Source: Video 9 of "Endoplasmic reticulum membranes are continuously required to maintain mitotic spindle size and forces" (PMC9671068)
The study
The authors microinject living syncytial Drosophila embryos, in which many nuclei share one cytoplasm, to perturb ER membranes acutely during a metaphase arrest, and test whether this affects the spindle and its function.

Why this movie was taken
It tests spindle function. The embryos' only cohesin (Rad21) can be cut by TEV protease; cohesin holds sister chromatids together. Embryos were arrested in metaphase with dominant-negative UbcH10(C114S), then injected with buffer (left, control) or cytATL (right), the cytosolic domain of atlastin, a dominant-negative inhibitor of ER membrane fusion. About 10 min later both received TEV protease. Green: ER (ERsp-EYFP-KDEL, a luminal marker). Red: chromosomes (H2B-mRFP1). Microtubules are not labelled. Spinning-disk confocal, one frame every 30 s; printed clock (min:s) counts from TEV injection, 00:00 to 10:00. Scale bar 10 µm.

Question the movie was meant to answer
How do the chromosomes behave over time after cohesin is cut, and does this differ between buffer- and cytATL-injected embryos?

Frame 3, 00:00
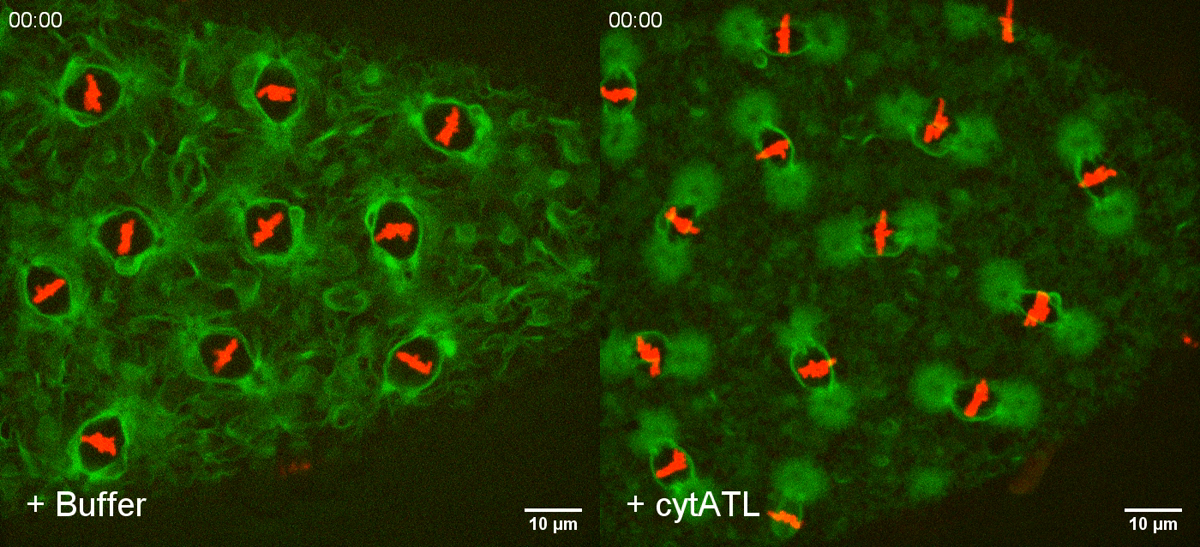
These syncytial nuclei divide in a shared cytoplasm, and each spindle is wrapped in an envelope of ER membrane. Sister chromatids are held together by cohesin while kinetochore microtubules pull them toward opposite poles, and this balanced tension keeps chromosomes on the metaphase plate. Normally the APC/C triggers destruction of securin and cyclin B, freeing separase to cut cohesin. Here UbcH10(C114S) blocks that step, so TEV must cut Rad21 directly while Cdk1 activity presumably stays high. Chromatid movement will therefore report whether the unlabelled spindle can still pull and hold chromosomes, and whether it needs normally organised ER to do so.

At TEV injection both embryos are still in metaphase, with compact H2B plates and no visible sister separation, so cohesin is probably largely intact. In the buffer embryo, the ER forms a nearly continuous envelope around an ER-free spindle region, thickens toward the poles, and extends as strands and sheets through the cytoplasm. In the cytATL embryo, the ER marker has gathered into a diffuse round cloud at each pole, leaving thin, incomplete envelopes beside the plates and grainy cytoplasm. Blocked fusion has probably fragmented the ER, with minus-end-directed transport perhaps collecting the pieces at the poles. The plates still lie across the pole-to-pole axis, so bipolar alignment survives this ER disruption.

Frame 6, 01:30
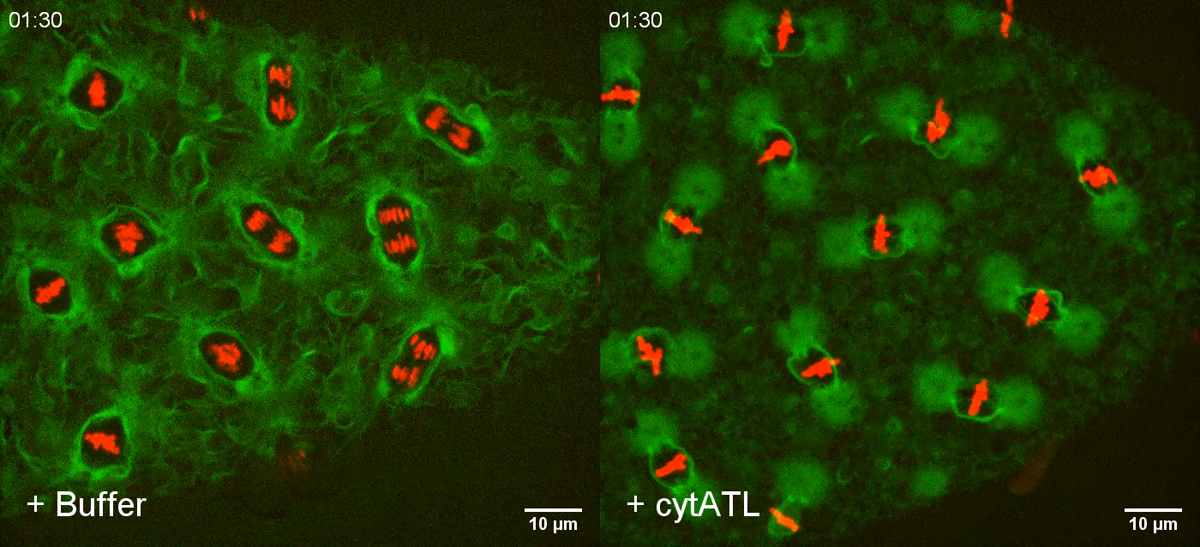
In the buffer embryo, TEV is now cutting enough Rad21 to release sister chromatids, and kinetochore microtubules pull them poleward. The first plates loosen by 00:30. By 01:00 the chromatids are spreading along the spindle axis, and by 01:30 five nuclei hold two separated sets, 5 to 6 µm apart between their centres. Separation this prompt, despite the APC/C block, suggests the arrested spindle was already under tension, with cohesin as the main restraint. Nuclei on one side of the embryo lead, while those farther away are only loosening or still have compact plates, probably because TEV is spreading from its injection site. In the nuclei that have split, the ER-free region inside the envelope lengthens from about 7 to 8 µm to about 10 to 11 µm yet stays nearly continuously enclosed, so the spindles inside are probably elongating too.

In the cytATL embryo, every plate remains compact between its polar ER clouds. Delayed TEV arrival or weaker spindle pulling could both explain this, so it does not yet show a spindle defect.

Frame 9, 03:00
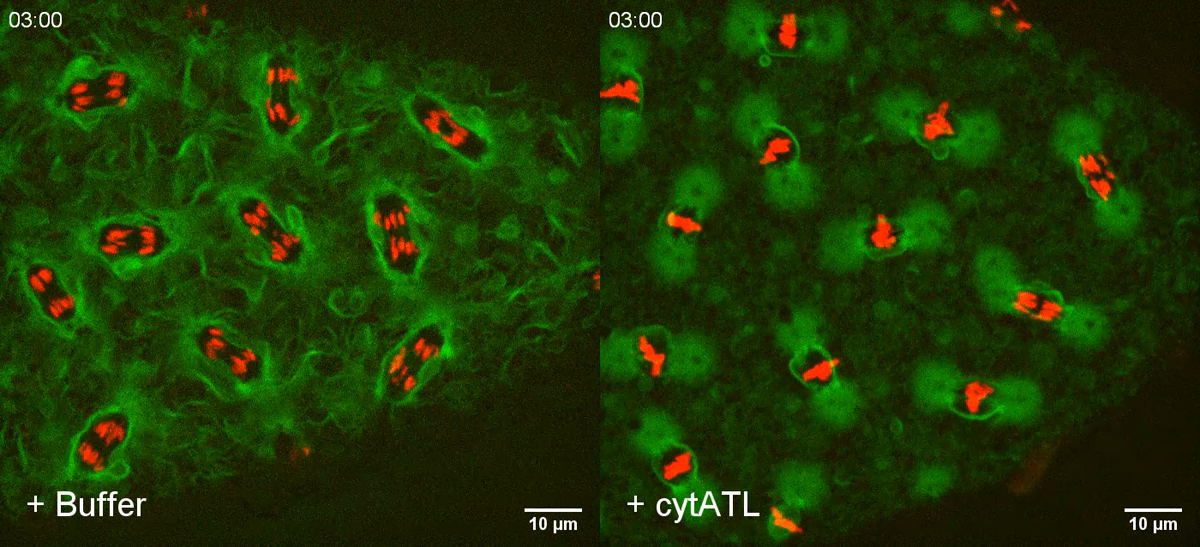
Spindles in the cytATL embryo can still pull sisters apart once cohesin is cut. On one side of that embryo, a plate loosens by 02:00, stretches and begins to split by 02:30, and a neighbour follows by 03:00. Their two sets are then about 4.4 µm apart between centres, and nearby plates farther in are starting to loosen. The rest remain compact, so TEV is probably spreading inward here too. This makes late delivery a better explanation for the earlier lag than a failure to pull, though slower or weaker pulling is not excluded.

In the buffer embryo, the separation wave has reached all visible nuclei, and the last plates divide between 02:00 and 03:00. The earliest responders are already losing order: some chromatids lie between the two groups, and one nucleus has chromatin back near its middle. In other work on fly embryos held in the same arrest, chromatids freed by TEV go through cycles of kinetochore attachment and detachment driven by error correction (PMC6168270). That is probably starting here. The ER envelopes remain elongated around these spindles.

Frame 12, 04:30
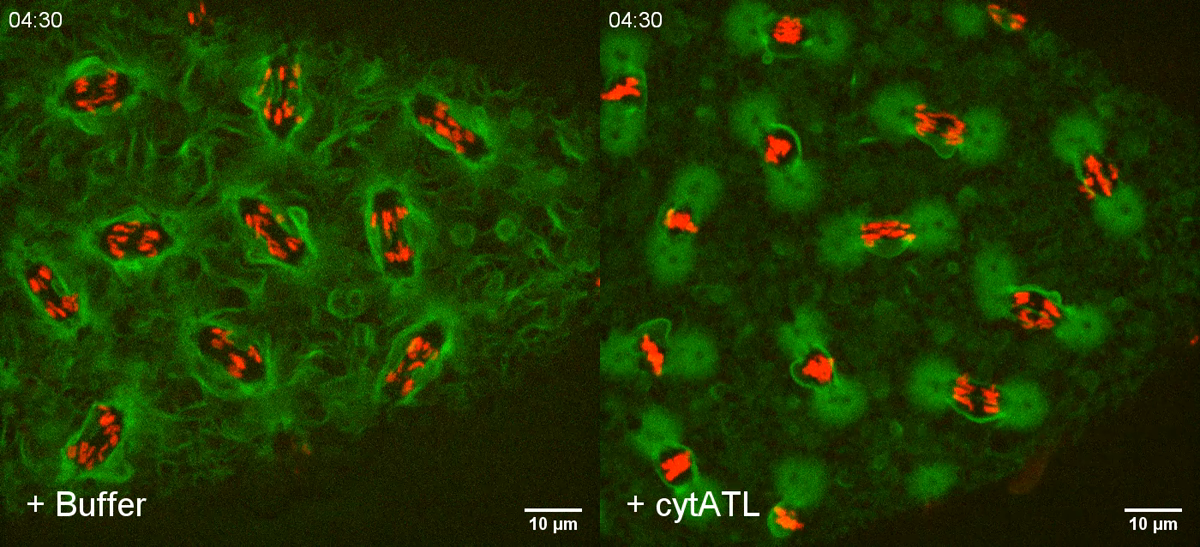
Spindles in the cytATL embryo pull sisters apart as TEV reaches them. Two more plates loosen by 03:30 and form two sets by 04:30, about 5 µm apart; the central plate stretches along its spindle axis but is not cleanly split. Nuclei farther in stay mostly compact, so the staggered timing still fits TEV spreading inward. As each nucleus splits, the ER-free zone between its polar clouds lengthens from about 5 to about 8 µm. The clouds' outer edges, and the dark centres that probably mark centrosomes, move apart by only about 0 to 2 µm. The chromatids are therefore probably moving mainly toward the poles, while the spindle between the clouds also lengthens and pushes into their inner faces.

The earliest cytATL responders now begin to lose order: one nucleus has clearly separated sets at 03:30, then chromatids back between them by 04:30, and its neighbour nearer the embryo edge is scattered. This resembles the buffer embryo with a delay, so unstable attachments after loss of tension probably arise in both.

In the buffer embryo, individual chromatids now spread through most spindles, blurring the two groups, while still inside their ER envelopes.

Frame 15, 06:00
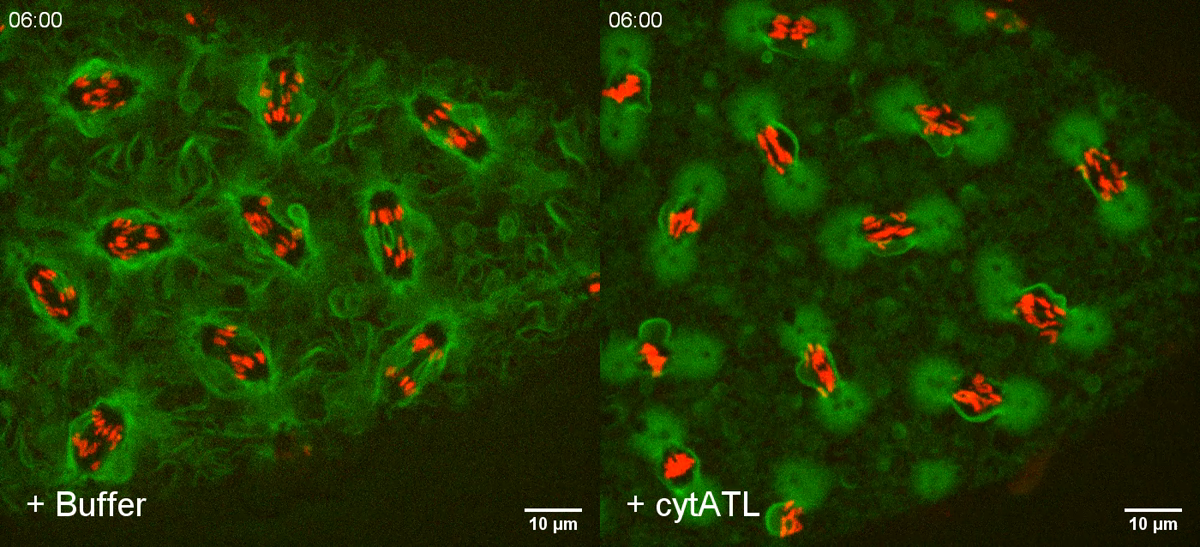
The freed chromatids in the cytATL embryo are not held at the poles. The nucleus near the edge that had two clear sets at 04:30 has chromatin filling the gap by 05:30 and is a jumbled cluster by 06:00, while its neighbour stays scattered, with one chromatid straying toward a polar ER cloud. The central nucleus briefly forms two clusters at 05:00, then has chromatids lying along its axis again. With no tension and Cdk1 presumably still high, kinetochores are probably detaching and reattaching.

TEV is still reaching nuclei farther in: two plates lengthen along their spindle axes by 05:30, another forms two groups, and the farthest remain compact.

In the buffer embryo, chromatids also keep rearranging, but several spindles hold or regain two groups; one blurred nucleus near the edge shows a clear gap by 06:00. Sets in cytATL may therefore be less stable, probably from weaker spindle forces or attachments, though the different timing makes this tentative.

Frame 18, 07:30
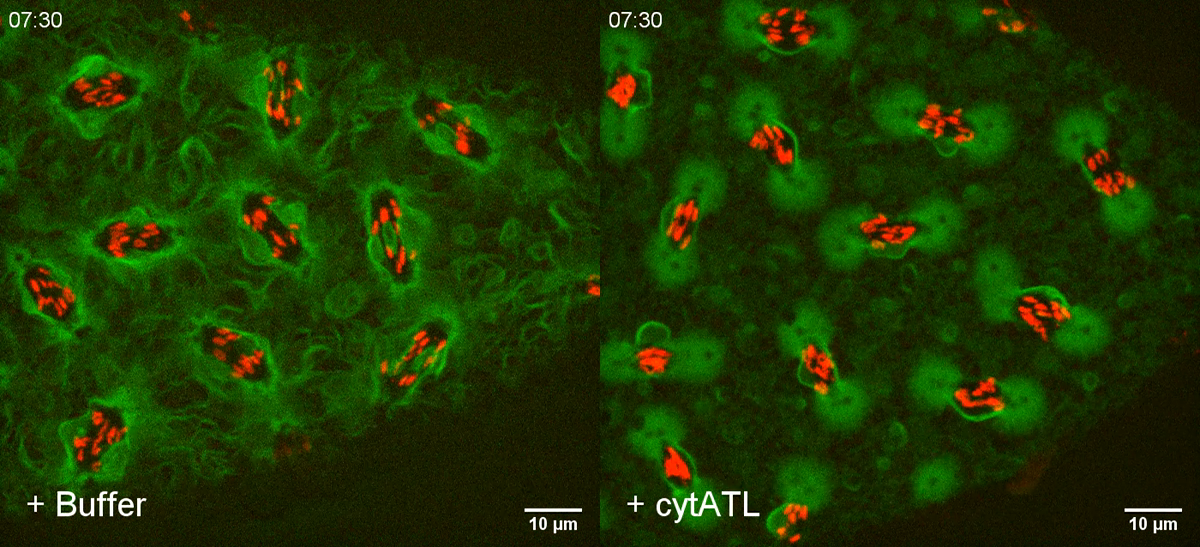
Freed chromatids keep moving within both sets of spindles, but neither embryo reaches a stable anaphase. In the buffer embryo, the nucleus near the edge that showed a clear gap at 06:00 has chromatids back in that gap by 07:00, and others still have chromatids between their end groups. Sets are therefore transient here too. Even so, four of ten buffer nuclei have a clear middle at 07:30, against one of the nine cytATL nuclei that have split, so freed chromatids reach or hold the poles less often in cytATL.

In the cytATL embryo, the scattered nucleus with the stray chromatid pulls into two groups with a clear gap at 06:30, then refills by 07:30, while the jumbled nucleus near the edge stays mixed. Another nucleus pinches in two at 06:30, shows two groups at 07:00 and is mixed again by 07:30. Such reversals fit kinetochores repeatedly losing and regaining attachments, and show that these spindles still exert force. Their chromatids spread over about 7.5 to 9.5 µm at 07:30, against about 8 to 12 µm in buffer, so their spindles may be shorter.

TEV probably continues inward: one compact cytATL plate stretches along its spindle axis by 07:00, while some of the farthest remain compact.

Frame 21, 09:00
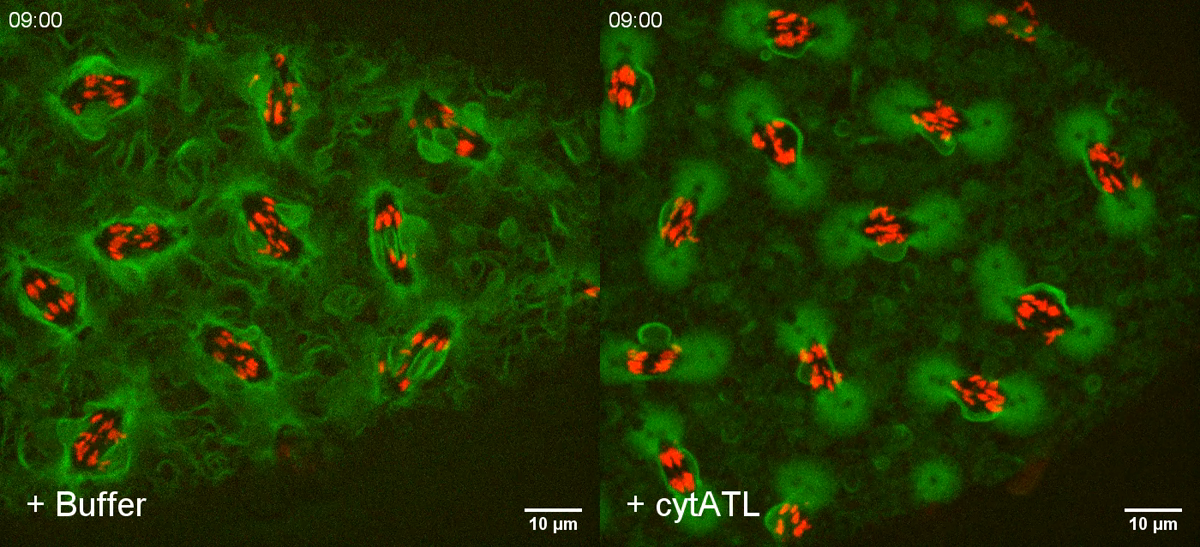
TEV has now reached even the slowest nuclei in the cytATL embryo. The three plates farthest in change shape from about 07:30 and stretch along their spindle axes by 08:30. By 09:00 two of them have divided into two chromatid groups, one to two minutes after they began to loosen, while the third has spread along its axis and is only starting to pinch. Late delivery therefore explains most of the lag, and even spindles held longest with disrupted ER can still pull sisters apart.

The earlier cytATL responders continue to shuffle. The right-edge nucleus, in two groups at 07:30, is filled in by 08:00 and still mixed at 09:00. In the central nucleus, chromatids that stretched over about 9 µm draw together to about 7 µm and sit nearer one pole, suggesting that poleward pull is not sustained.

In the buffer embryo, several spindles are still mixed, but one keeps two groups about 7.5 µm apart throughout. A closed loop of ER lies along the axis between those two groups. Their lasting separation may therefore reflect membrane occupying the middle of the spindle, rather than only a longer spindle or a stronger pull.

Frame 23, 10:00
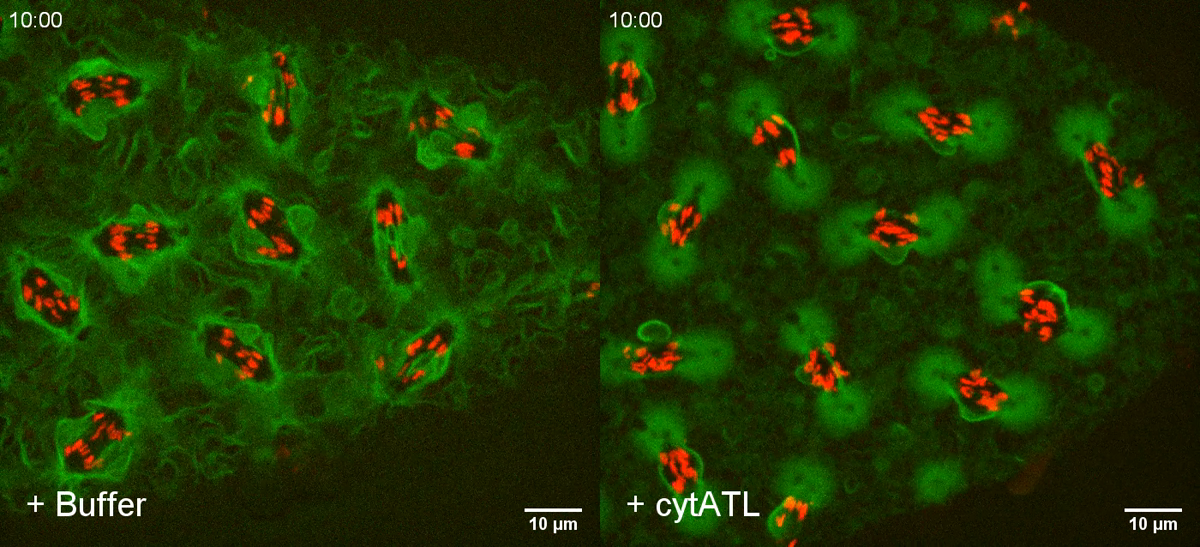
By ten minutes after TEV injection, freed chromatids in both embryos are still being pulled and released, with no stable anaphase. In the buffer embryo, the central nucleus clears its middle and regains two groups, while others keep chromatids between theirs; the widely spaced pair stays apart, still with ER membrane between its groups.

In the cytATL embryo, a nucleus with bridging chromatids separates into two groups with a clear gap by 10:00. Chromatids in the central nucleus draw in to about 6 µm at 09:30 and extend again to about 8 µm, so poleward pull there is intermittent rather than simply lost. The last of the farthest plates pulls into two groups, while the other two, divided by 09:00, have refilled their gaps, probably as kinetochores lose attachment once tension goes.

Chromatids stay condensed and neither embryo visibly rebuilds nuclei, consistent with Cdk1 staying high. The polar ER clouds also persist, so these spindles separate sisters without normal ER organisation. Timed from each nucleus's own split, cytATL sets reach 4.2 to 5.8 µm apart within two minutes, against 5.7 to 7.0 µm in buffer. Late TEV arrival alone does not predict this smaller separation, which may reflect shorter spindles or weaker pulling, though slower cohesin cleavage could add to it.

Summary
Cohesin holds sister chromatids together on the arrested plate while kinetochore microtubules pull them poleward. With the APC/C blocked, TEV cleavage of Rad21 releases them. At 00:00 both embryos hold compact plates. Buffer spindles lie inside nearly continuous ER envelopes, whereas cytATL spindles have ER clouds at their poles and only thin, partial envelopes beside the plates.

In buffer, plates loosen from 00:30, five nuclei have split by 01:30, and all visible nuclei have two sets by 03:00. From 03:00 to 04:30 the sets lose order, and chromatids then shuffle until 10:00. In cytATL, the first clear separations come at about 03:00 and the wave moves inward, dividing the farthest plates between 08:30 and 10:00. These chromatids also separate, mix and sometimes regroup. High Cdk1 activity probably lets tensionless kinetochores detach and reattach, as reported for TEV-freed chromatids in this arrest (PMC6168270). Neither embryo reaches a stable anaphase, and the polar ER clouds persist throughout.

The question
Partly answered. After cohesin cleavage, sisters move apart and then shuffle in both embryos, so disrupted ER does not abolish spindle pulling (03:00, 06:00, 10:00). The cytATL response differs in degree. Timed from each nucleus's own split, sets reach 4.2 to 5.8 µm apart within two minutes (12 nuclei), against 5.7 to 7.0 µm in buffer (10 nuclei). After splitting, the middle of the spindle is clear of chromatids in about 5% of frames, against about a third in buffer. Late TEV delivery explains much of the later start but not, by itself, the smaller separation. Shorter spindles are a likely contributor: in this study's companion movie with labelled tubulin, spindle bodies shorten from about 13 to 10 µm over nine minutes after cytATL, with centrosomes standing off their ends, but only from about 15 to 13.5 µm after buffer. In another companion movie, active UbcH10 lets cytATL spindles part their chromosomes into two well-spaced sets, so the shuffling here comes from the arrest rather than from an inability to segregate. With one embryo per condition and no microtubule label, this movie cannot separate shorter spindles from weaker pulling or slower cohesin cleavage.

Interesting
1. Cutting cohesin lengthens the spindle region in both embryos. The ER-free zone grows from about 7 to 8 µm to 10 to 12 µm in buffer, and from about 5 to 8 µm in cytATL, at the time each nucleus splits. In cytATL the polar clouds' outer edges part by only about 0 to 2 µm. Cohesin may restrain spindle length in both, with cytATL spindles simply starting shorter. In other fly embryos, ER that over-accumulates at the poles goes with short spindles (PMC10690056). Confidence is moderate for the lengthening and low for the cause. Labelled tubulin and centrosomes, timed from each split, would test it.

2. ER lobes bulge beside spindles in both embryos. In cytATL some grow from about 03:00 beside plates that are still compact, and similar lobes appear in arrested buffer embryos without TEV, so prolonged arrest rather than chromatid separation may cause them. In buffer, an ER loop also comes to lie between the two groups of one nucleus and might keep them apart. Confidence is moderate for the lobes and low for their effect. Three-dimensional imaging with a kinetochore marker would help.

3. The separation wave crosses about 70 µm of embryo in about 1.5 minutes in buffer but takes about 6.5 minutes to cross 84 µm in cytATL. Injection position or dose could explain this, or altered cytoplasm could slow TEV. Sisters separate only after more than 80% of cohesin is lost (PMC6168270), so a modest difference in TEV dose could give a large delay. Confidence in the cause is low. Fluorescent TEV, tagged Rad21 and an inert tracer would separate delivery from spindle response.

